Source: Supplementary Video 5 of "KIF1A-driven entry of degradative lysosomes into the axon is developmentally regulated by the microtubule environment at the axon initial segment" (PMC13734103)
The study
The authors use cultured embryonic rat hippocampal neurons and human iPSC-derived neurons to ask how KIF1A moves lysosomal vesicles in dendrites and axons as neurons mature.

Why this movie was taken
It compares normal KIF1A with T258M, a disease-associated motor-domain mutant reported earlier to bind GTP-tubulin more strongly. The region filmed is the axon initial segment (AIS, a specialised part of the proximal axon) of live day-in-vitro 7 (DIV7) rat neurons. Three stacked panels, by their labels: top, mNG (mNeonGreen alone, control); middle, mNG-KIF1A-WT; bottom, mNG-KIF1A-T258M. Green is mNG or mNG-KIF1A; magenta is SiR-Lys, a live probe for active cathepsin D, marking degradative lysosomes; overlap looks white. Arrowheads are added by the authors to point out example vesicles. Spinning-disk microscopy; the printed clock runs from 0.00 to 29.85 s over 200 frames, about 0.15 s apart. No scale bar is visible, and which end faces the cell body is not labelled.

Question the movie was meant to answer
Does the T258M mutation change how KIF1A and SiR-Lys-positive vesicles move, separately or together, through the AIS?

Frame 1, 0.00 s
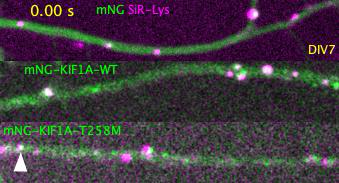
The axon initial segment is the gateway through which cargo leaves or re-enters the cell body. Its microtubules, like those elsewhere in mammalian axons, point mostly plus-end outward, so KIF1A, a plus-end-directed kinesin-3, should carry vesicles away from the soma while dynein pulls them back. KIF1A is thought to be largely autoinhibited in the cytosol until it dimerizes and engages cargo. T258M lies in the motor domain and was reported to strengthen binding to GTP-tubulin, yet modelling and neurite-accumulation assays elsewhere pointed to weaker microtubule engagement and reduced motor activity [PMC5624960]. Either could change how long, how fast or how far lysosomes travel.

At the start, mNG alone fills the control axon, as expected of a freely diffusing protein, except that one SiR-Lys-positive lysosome also holds bright mNG. Wild-type KIF1A shows a diffuse pool plus brighter spots, suggesting that some motors are concentrated on vesicles. T258M looks patchier against a noisier background, though lower expression or contrast scaling could contribute. Lysosomes with active cathepsin D sit in all three axons, and several in the wild-type axon cluster beside or overlap KIF1A spots. The arrowhead marks a small anterograde vesicle positive for both T258M and SiR-Lys. Overlap alone does not prove attachment, since mNG without a motor can also sit on a lysosome; joint movement would be stronger evidence, and one frame cannot show it.

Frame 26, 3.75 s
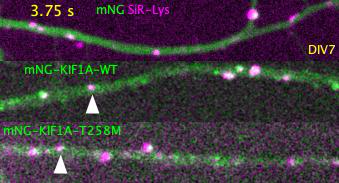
Lysosomes are being hauled both ways along the axon in all three neurons, including the mNG control, where endogenous motors suffice. The arrowed vesicles are anterograde by the authors' marking, so their direction is outward. Wild-type KIF1A also rides carriers without clear SiR-Lys, probably synaptic or dense-core precursors: several small spots already run outward, two to three times as fast as the lysosome that will be arrowed.

The brightest double-positive spot in the wild-type axon shows why overlap can mislead. It resolves by 0.60 s into a KIF1A-rich spot that stays almost in place and a SiR-Lys-positive lysosome that leaves it and runs steadily, later arrowed. These were probably two neighbouring carriers. The runner keeps a modest KIF1A signal of its own, clearer than the mNG signal on control runners, so some motor probably travels with it.

The arrowed T258M vesicle keeps mutant motor and SiR-Lys together as it travels, stronger evidence for attachment than the starting overlap, although one control lysosome likewise carries concentrated mNG as it moves inward. The mutant vesicle moves quickly until about 2.5 s, then slows, so the mutation does not block movement. A larger lysosome ahead travels the opposite way while another stays parked. The slowing could reflect motor competition, crowding or altered track binding; one vesicle cannot tell.

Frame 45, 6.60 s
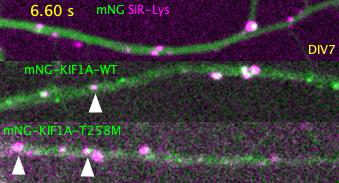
The arrowed T258M vesicle was paused, not permanently stalled. It barely moves until about 4.65 s, then resumes outward with motor and SiR-Lys still together, and draws level with the large lysosome coming the other way. A larger SiR-Lys-positive lysosome, newly arrowed, enters by about 5.1 s and travels the same way. Tighter track binding might lengthen pauses, but the wild-type runner has now nearly stopped too, so pausing is not peculiar to the mutant.

The control shows what endogenous motors can do: one lysosome passes another going the opposite way and keeps a steady, fast run until it meets a parked lysosome. Opposite-polarity motors on separate carriers would explain such passing. Behind it, the inward-moving lysosome that carried concentrated mNG seems to resolve at about 5 s into a SiR-Lys-rich lysosome that stops and an mNG-rich body that moves on. Untargeted mNG can thus accumulate on or in an organelle, so co-movement of the two signals is not by itself proof of a bound motor.

In the wild-type axon, a lysosome carrying KIF1A moves inward and joins the parked cluster. KIF1A spots lacking clear SiR-Lys keep running outward past it, probably motors on other cargo, since KIF1A is known to carry dense-core vesicles and synaptic vesicle precursors.

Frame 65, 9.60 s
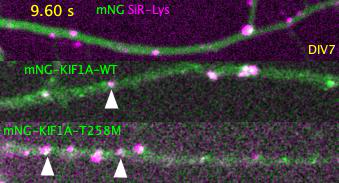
Lysosomes are getting past obstacles in all three axons, so meeting another organelle need not end a run. The arrowed T258M vesicle slides past the large lysosome, which has now stopped, then speeds up on the far side with motor and SiR-Lys still together. A smaller double-positive vesicle travels the same way but ends up against that stopped lysosome by about 9.15 s. The larger arrowed lysosome slows after 8.1 s, while a lysosome farther along moves the opposite way, so the mutant motor does not impose one direction.

The wild-type lysosome's stop was also a pause: it stays put until about 8.1 s, then moves toward the parked cluster. Pausing and restarting therefore occurs with either motor, probably as active motors change or tethers release.

In the control, the fast lysosome leaves the parked one, reaches the large lysosome at the branch point, and probably turns into the side branch, where a small lysosome appears moving outward. Endogenous motors suffice for this run; the turn suggests that it followed branch microtubules.

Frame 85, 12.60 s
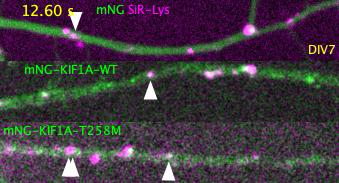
KIF1A can ride on vesicles going either way, so its presence alone does not set direction. In the wild-type axon, the arrowed lysosome advances outward fairly steadily toward the cluster, while a bright KIF1A spot without clear SiR-Lys approaches slowly from the distal side. A small lysosome also leaves the cluster inward. Since the authors mark the arrowed direction as anterograde, dynein probably wins on these inward carriers, with KIF1A riding inactive or overpowered. KIF1A-GFP was likewise seen moving both ways with its cargo BACE1 in other neurons [PMC5132087].

In the T258M axon, the arrowed vesicle draws level with a second lysosome at about 10.65 s and passes it, still double-positive. That lysosome, already drifting inward, meets the smaller double-positive vesicle, which has freed itself from the stopped lysosome. The larger arrowed lysosome creeps forward more slowly, possibly because of drag or opposing motors.

In the control, endogenous motors both restart and reverse cargo. A lysosome parked until about 11.1 s sets off quickly outward. Another that had been running outward turns around at about 11 s and heads back in, meeting a smaller lysosome that has just begun to move outward and is now arrowed.

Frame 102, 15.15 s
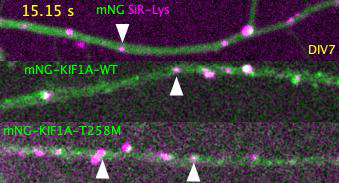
Lysosomes often slow or pause near other cargo and then continue, probably as motor engagement or local drag changes. In the T258M axon, the larger arrowed lysosome reaches the parked one by about 14.25 s and slides alongside it, while a vesicle carrying mutant motor and SiR-Lys leaves the pair ahead. It follows the arrowed vesicle, which pauses again from about 14.25 s, still double-positive.

Wild-type KIF1A now shows clearer co-transport: a brightly double-positive vesicle enters outward and travels until it reaches a parked one near 14.7 s. Joint movement is therefore not peculiar to T258M. A KIF1A spot without clear SiR-Lys also catches up with the arrowed lysosome by 13.8 s, overlaps it and emerges ahead from about 14.4 s, leaving it behind. It most simply passed without docking, so a lysosome that carries some KIF1A can still move more slowly than other KIF1A cargo on the same stretch.

In the control, the newly arrowed lysosome creeps away from its neighbours, then accelerates after about 14.25 s, so endogenous motors can also produce abrupt speed changes.

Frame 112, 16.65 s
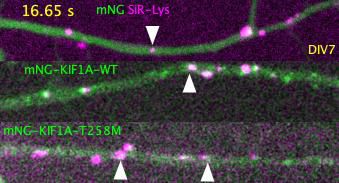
Carriers that meet in the axon usually come apart again, so most of these contacts look like brief encounters rather than fusion. In the wild-type axon, the merged spot resolves by 15.45 s. A KIF1A-rich vesicle stays behind while a vesicle carrying KIF1A and SiR-Lys runs on, most simply the newcomer passing the parked one. A double-positive vesicle also leaves the cluster and meets the arrowed lysosome head-on by 16.65 s. Farther along, a KIF1A-rich spot emerges beside the large lysosome, so some of that lysosome's apparent motor signal probably came from an overlapping carrier.

In the T258M axon, the larger arrowed lysosome frees itself from its parked neighbour and reaches the next lysosome. The smaller arrowed vesicle restarts, then slows after about 15.9 s as the double-positive vesicle behind closes in. The mutant motor still permits repeated restarts.

In the control, the arrowed lysosome hesitates between about 15.6 and 16.1 s and then runs on, while another passes the large lysosome and continues along the main axon, so the branch point does not impose one route.

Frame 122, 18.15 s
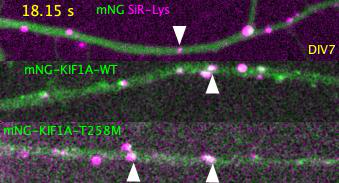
Lysosomes travelling in opposite directions can pass through the same narrow stretch of axon, probably on separate microtubules or by stepping around one another. In the wild-type axon, the head-on meeting resolves by 17.10 s. The arrowed lysosome continues over the large parked one, while the vesicle carrying KIF1A and SiR-Lys goes the other way. Another double-positive vesicle runs steadily outward toward them, so wild-type KIF1A again accompanies lysosomal carriers in both directions, fitting shared occupancy with dynein. Beside the large lysosome farther along, the KIF1A-rich spot moves away, supporting their reading as separate carriers.

In the T258M axon, the following double-positive vesicle catches the smaller arrowed one by about 17.4 s. They can no longer be resolved and creep forward, which may be overlap, tethering or fusion. The larger arrowed lysosome edges past its neighbour.

In the control, the arrowed lysosome keeps running and another enters behind it in the same direction, again on endogenous motors.

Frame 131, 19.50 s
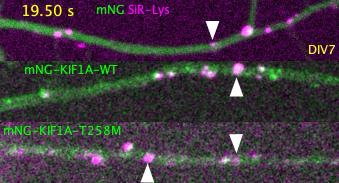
Carriers in contact again come apart, which argues against fusion of the T258M pair. The two vesicles resolve at about 18.6 s and both move on. The arrowed leader pulls ahead with visible SiR-Lys but only faint mutant signal, while the follower looks richer in motor. Motor load may therefore differ between them, although their overlap blurs which vesicle carried the earlier signal. The larger arrowed lysosome leaves its neighbour and runs more freely, consistent with release from drag or a tether.

In the wild-type axon, the arrowed lysosome leaves the cluster steadily, and a small SiR-Lys-positive vesicle stays behind. From about 19.2 s it overlaps the large lysosome, which has drifted slightly toward it, so they cannot be told apart. The faster double-positive vesicle meets its slower counterpart head-on at 19.5 s, so speed varies even among KIF1A-bearing carriers.

In the control, the arrowed lysosome keeps running toward the branch point, and the one behind reaches a parked neighbour, both on endogenous motors.

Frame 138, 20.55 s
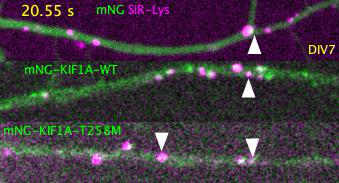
The wild-type overlaps prove to be passing encounters. The arrowed lysosome emerges beyond the large one by about 20.1 s and moves on in its original direction, leaving it nearly in place, so neither fusion nor lasting capture occurred. The two double-positive vesicles that met head-on become indistinguishable at about 20.1 s, then separate. They most simply passed each other, though a rebound would look similar. A KIF1A spot without clear SiR-Lys leaves the KIF1A-rich group and outpaces the arrowed lysosome in the same direction, probably on smaller or non-lysosomal cargo.

In the T258M axon, the leader and its double-positive follower advance with nearly constant spacing, so the leader's fainter motor signal brings no obvious speed difference. The larger arrowed lysosome also runs steadily, while another moves the opposite way near the edge of the filmed segment.

In the control, one lysosome passes its parked neighbour and another enters behind it, while the arrowed one disappears against the large lysosome at the branch point; its route is not yet resolved.

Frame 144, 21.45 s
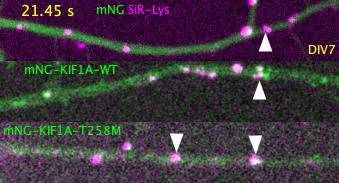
Lysosomes keep passing the branch point and one another, so local encounters slow these carriers without fixing their route. In the control, the arrowed lysosome emerges beyond the large one and stays on the main axon, then becomes hard to separate from a parked neighbour. Another appears in the side branch, moving inward, and the lysosome that had just entered turns around at about 20.6 s and drifts back, so endogenous motors work both ways and can switch on one carrier.

In the wild-type axon, the two double-positive vesicles keep diverging, the faster nearing the parked cluster, which favours passing over rebound. The arrowed lysosome reaches the KIF1A-rich group by about 21.0 s and slows there; their overlap does not show motor transfer.

In the T258M axon, the leader slows on reaching a small lysosome that has been parked at this site since about 10 s, and its follower catches it again. By 21.15 s all three lie within one compact signal, so the SiR-Lys-rich edge beside the motor-rich part probably includes the parked lysosome. The larger arrowed lysosome advances steadily, so the slowing is local rather than a general arrest by the mutant.

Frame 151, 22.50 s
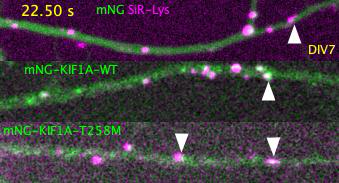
Paused or crowded carriers restart without carrying everything they touched with them. In the wild-type axon, the arrowed lysosome moves slowly onto a nearly stationary KIF1A-rich spot and its motor signal brightens from about 22.2 s. This could be docking or superposition on top of the modest KIF1A signal it already carried, and only continued joint travel would support added motor. From 21.6 s a small SiR-Lys-positive vesicle separates behind it and drifts back toward the large lysosome, so it was probably a separate carrier. The faster double-positive vesicle merges with the cluster, while its slower counterpart keeps moving away.

In the T258M axon, the compact pair moves off again as an elongated double-positive signal. The faint SiR-Lys spot resolved behind it by about 22.2 s is the lysosome that was parked there before the pair arrived, so the pair passed it without dragging it along or being stopped for long. The larger arrowed lysosome now only creeps forward, so it slows as the pair ahead restarts.

In the control, the arrowed lysosome clears its parked neighbour by 21.9 s and reaches the next, while the side-branch lysosome continues inward and then stalls from about 22.1 s, both on endogenous motors.

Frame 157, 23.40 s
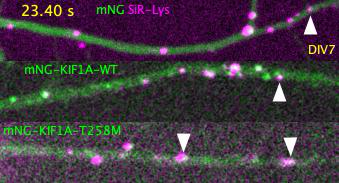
The wild-type overlap now reads as superposition rather than docking. The arrowed lysosome draws ahead from about 22.8 s, while the KIF1A-rich spot stays nearly where it was. The lysosome leaves with about the same modest KIF1A signal it had before the encounter, so it probably neither gained nor lost much motor. One lysosome leaves the cluster in the opposite direction. A small vesicle emerges the other way, possibly the faster double-positive one, and reaches the large lysosome as the small vesicle drifting back closes in from the far side. The slower double-positive vesicle has paused.

In the T258M axon, the elongated double-positive signal advances without stopping, still compatible with two close vesicles, and pulls away from the small parked lysosome it passed. The larger arrowed lysosome still creeps, so speed differs between carriers in one mutant-expressing axon.

In the control, the arrowed lysosome leaves another parked neighbour, while the side-branch lysosome remains stalled beside the junction, both with endogenous motors alone.

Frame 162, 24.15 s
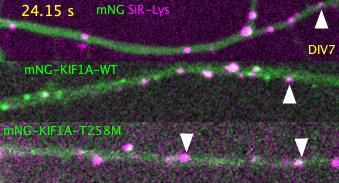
The brightest KIF1A-rich carriers without clear SiR-Lys now travel in close succession through the wild-type axon, part of the outward traffic seen since the start. One approaches the parked double-positive spot, another runs well ahead, and by 24.00 s a third enters behind. All share the arrowed lysosome's anterograde direction, as expected of active KIF1A on plus-end-out microtubules. The arrowed lysosome keeps moving while the KIF1A-rich spots it passed stay nearly in place, strengthening superposition over docking. A small SiR-Lys-positive vesicle clears the large lysosome and by 24.15 s has apparently passed the one drifting back.

In the T258M axon, the double-positive signal becomes more compact and keeps advancing, with a weak SiR-Lys spot briefly resolved behind it near 23.85 s. This one lies well beyond the parked lysosome, so it is probably the lagging partner. A larger lysosome enters ahead by 24.00 s. The larger arrowed one still creeps, as a faint double-positive vesicle closes in behind.

In the control, the arrowed lysosome and two followers advance, the middle one fastest, while the side-branch lysosome stays stalled.

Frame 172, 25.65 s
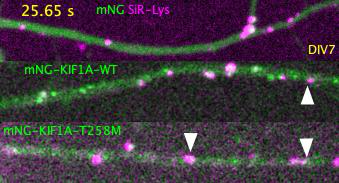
A second wild-type lysosome repeats the arrowed one's behaviour, which supports reading such overlaps as encounters between separate carriers. The small SiR-Lys-positive vesicle that had cleared the large lysosome runs onto a nearly stationary KIF1A-rich spot, looks brightly double-positive by about 24.9 s, then draws ahead from 25.2 s without that spot, keeping only a modest KIF1A signal. The arrowed lysosome moves on steadily, while the small vesicle drifting back reaches the large lysosome. In the KIF1A stream, one spot reaches the parked double-positive spot and others lie beyond it, so that parked cargo does not block the track.

In the T258M axon, the leading double-positive signal nearly halts and stretches from about 24.9 s, with SiR-Lys reaching backward. The lagging partner has probably caught up, although one elongated carrier remains possible. The larger arrowed lysosome still creeps as its faint follower merges with it optically.

In the control, the arrowed lysosome exits and the middle one runs steadily to the branch point, while the stalled side-branch lysosome starts inward again at about 25.1 s, all without added motor.

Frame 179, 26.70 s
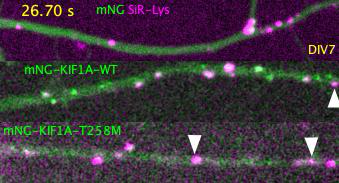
The wild-type KIF1A stream keeps flowing past parked cargo. The spot that had reached the parked double-positive vesicle emerges beyond it by about 26.4 s, and those ahead run on, so most motor in that stream is on separate carriers. Farther along, the second lysosome follows the arrowed one and leaves the stationary KIF1A-rich spot well behind. It looks double-positive from about 26.4 s while still moving, with another KIF1A spot advancing just ahead. This could be shared transport or a carrier travelling alongside. Meanwhile, a lysosome on the other side of the large one moves oppositely, toward the cluster.

In the T258M axon, the stretched signal now resolves into two close SiR-Lys-positive spots. The front one creeps ahead, favouring two carriers over one elongated vesicle, while the large lysosome ahead approaches slowly from the opposite direction. The larger arrowed lysosome speeds up after 26.4 s, so its creeping was again temporary.

In the control, the middle lysosome clears the branch point by 26.1 s and overtakes a parked neighbour on endogenous motors.

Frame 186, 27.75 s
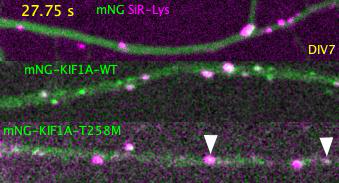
Oncoming cargo passes the T258M pair without stopping it, and the encounter strengthens the reading of two separate carriers. The large lysosome runs inward through the pair at about twice the speed of the mutant-bearing carriers, overlapping the arrowed leader by about 27.3 s. The leader emerges beyond it by 27.45 s, moving on with faint mutant motor and SiR-Lys together. Its partner stays almost in place until the large lysosome covers it, so carriers that had travelled together respond independently. The larger arrowed lysosome also keeps moving.

In the wild-type axon, the arrowed lysosome exits and the second one overtakes a KIF1A spot. Its own motor signal fluctuates as it passes neighbouring spots but stays above the surrounding axon in most frames, which favours shared transport with a small motor load. Another small vesicle leaves the large lysosome in the same direction, while two lysosomal carriers farther back move inward and the KIF1A stream advances between them and the parked vesicle.

In the control, the side-branch lysosome completes its way to the junction and merges optically with the large one by about 27.5 s, again on endogenous motors.

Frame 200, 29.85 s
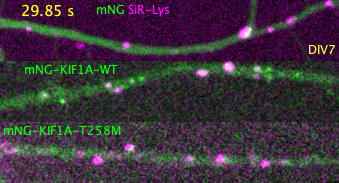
Opposing motors can trade control on a single lysosome without added KIF1A. In the control, the lysosome that had turned back near 20.6 s drifts inward until about 28.80 s, then reverses again and comes outward past its starting point, as a dynein-kinesin switch would produce. In a reconstituted system, dynein and a kinesin-3 on one vesicle gave such reversals without added regulators [PMC10662051]. The middle lysosome passes its parked neighbour and speeds away.

In the wild-type axon, the second lysosome exits. The two carriers moving inward merge optically near 29.10 s, then separate, the faster apparently overtaking, while outward-moving KIF1A-rich spots end up beyond them.

In the T258M axon, the arrowed leader exits after 28.05 s. The large inward-moving lysosome slows as a double-positive spot trails it; if this is the leader's partner, it has reversed. The larger arrowed lysosome creeps to a near halt.

Across the movie, T258M permits vesicle association, runs, pauses and restarts. What differs most in this axon is speed: mutant-bearing carriers all move outward at a similar, slow pace, without the fast runs, about twice as quick, made by many wild-type KIF1A carriers. Whether that holds needs many axons.

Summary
The proximal axon carries lysosomes both ways. The authors' arrowheads mark anterograde vesicles, so the arrowed direction is outward, probably kinesin-driven, and the opposite direction inward, probably dynein-driven. In the mNG control, endogenous motors alone supported runs, pauses, restarts, passage through a branch point and several reversals (about 11, 20.6 and 28.8 s).

In the wild-type axon, the arrowed lysosome separated from a KIF1A-rich spot by 0.60 s, paused until about 8.1 s, crossed crowded regions and exited by 27.75 s, with a modest KIF1A signal of its own throughout. Other vesicles carried KIF1A and SiR-Lys together, inward from the start and outward at 13–22 s. KIF1A carriers without clear SiR-Lys ran outward from the first second, the fastest about twice as fast as the arrowed lysosome or more.

In the T258M axon, the arrowed vesicle carried mutant motor and SiR-Lys through repeated runs and pauses, met a follower from 17.4 s, passed a long-parked lysosome at about 20.4–22.2 s, was passed by a large inward-moving lysosome near 27.3 s, and exited after 28.05 s. Most encounters ended in separation, so carriers usually passed rather than fused.

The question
The movie answers this only partly. T258M does not abolish lysosome association or movement: the arrowed double-positive vesicle advances from 0.00 through 12.60 and 24.15 s. Wild-type KIF1A also travels with SiR-Lys, so co-movement is not unique to the mutant, and the two arrowed lysosomes run at similar speeds if the panels share a scale. The clearest difference is in motor-bearing carriers overall. Many wild-type ones run outward roughly twice as fast as the mutant ones, and no mutant carrier tracked matched the fast class. T258M also has outward carriers without clear SiR-Lys, but they move at the same slow pace as its lysosomes. Different scaling is an unlikely excuse, because the large lysosome in the T258M axon runs inward quickly at 27–28 s. Slower stepping or tighter track binding would fit; the movie cannot separate them. Concentrated mNG also moves on one control organelle (0–11 s), so co-movement alone is not proof of motor attachment. With one axon per condition, changes in speed, pausing, direction or co-transport frequency cannot be established.

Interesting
1. Wild-type KIF1A carriers without clear SiR-Lys stream past a double-positive vesicle that stays parked from 0.00 to 29.85 s. KIF1A presence therefore does not ensure motion; the parked vesicle may be tethered or its motors inactive. The parking is clear, the cause speculative. Imaging it with dense-core vesicle, synaptic-precursor and actin markers, then disrupting actin, would test this.

2. A large control lysosome jitters back and forth in the side branch between about 2 and 4.5 s, then moves to the junction by about 10 s and remains near it while others pass. The junction may retain large lysosomes. Confidence is low from one example; mapping pauses against lysosome size and microtubule polarity at many branches would help.

3. Wild-type KIF1A carriers split into fast ones, mostly without SiR-Lys, and slower lysosomal ones, whereas T258M carriers of both kinds move alike. The mutation may cap the motor's speed, which would show most on light cargo, while lysosomes may already be limited by drag or opposing motors. Confidence is moderate for the speeds in these axons and low for the cause; kymographs from many axons with known scale, plus single-molecule assays on GTP-like and GDP microtubules, could test it.

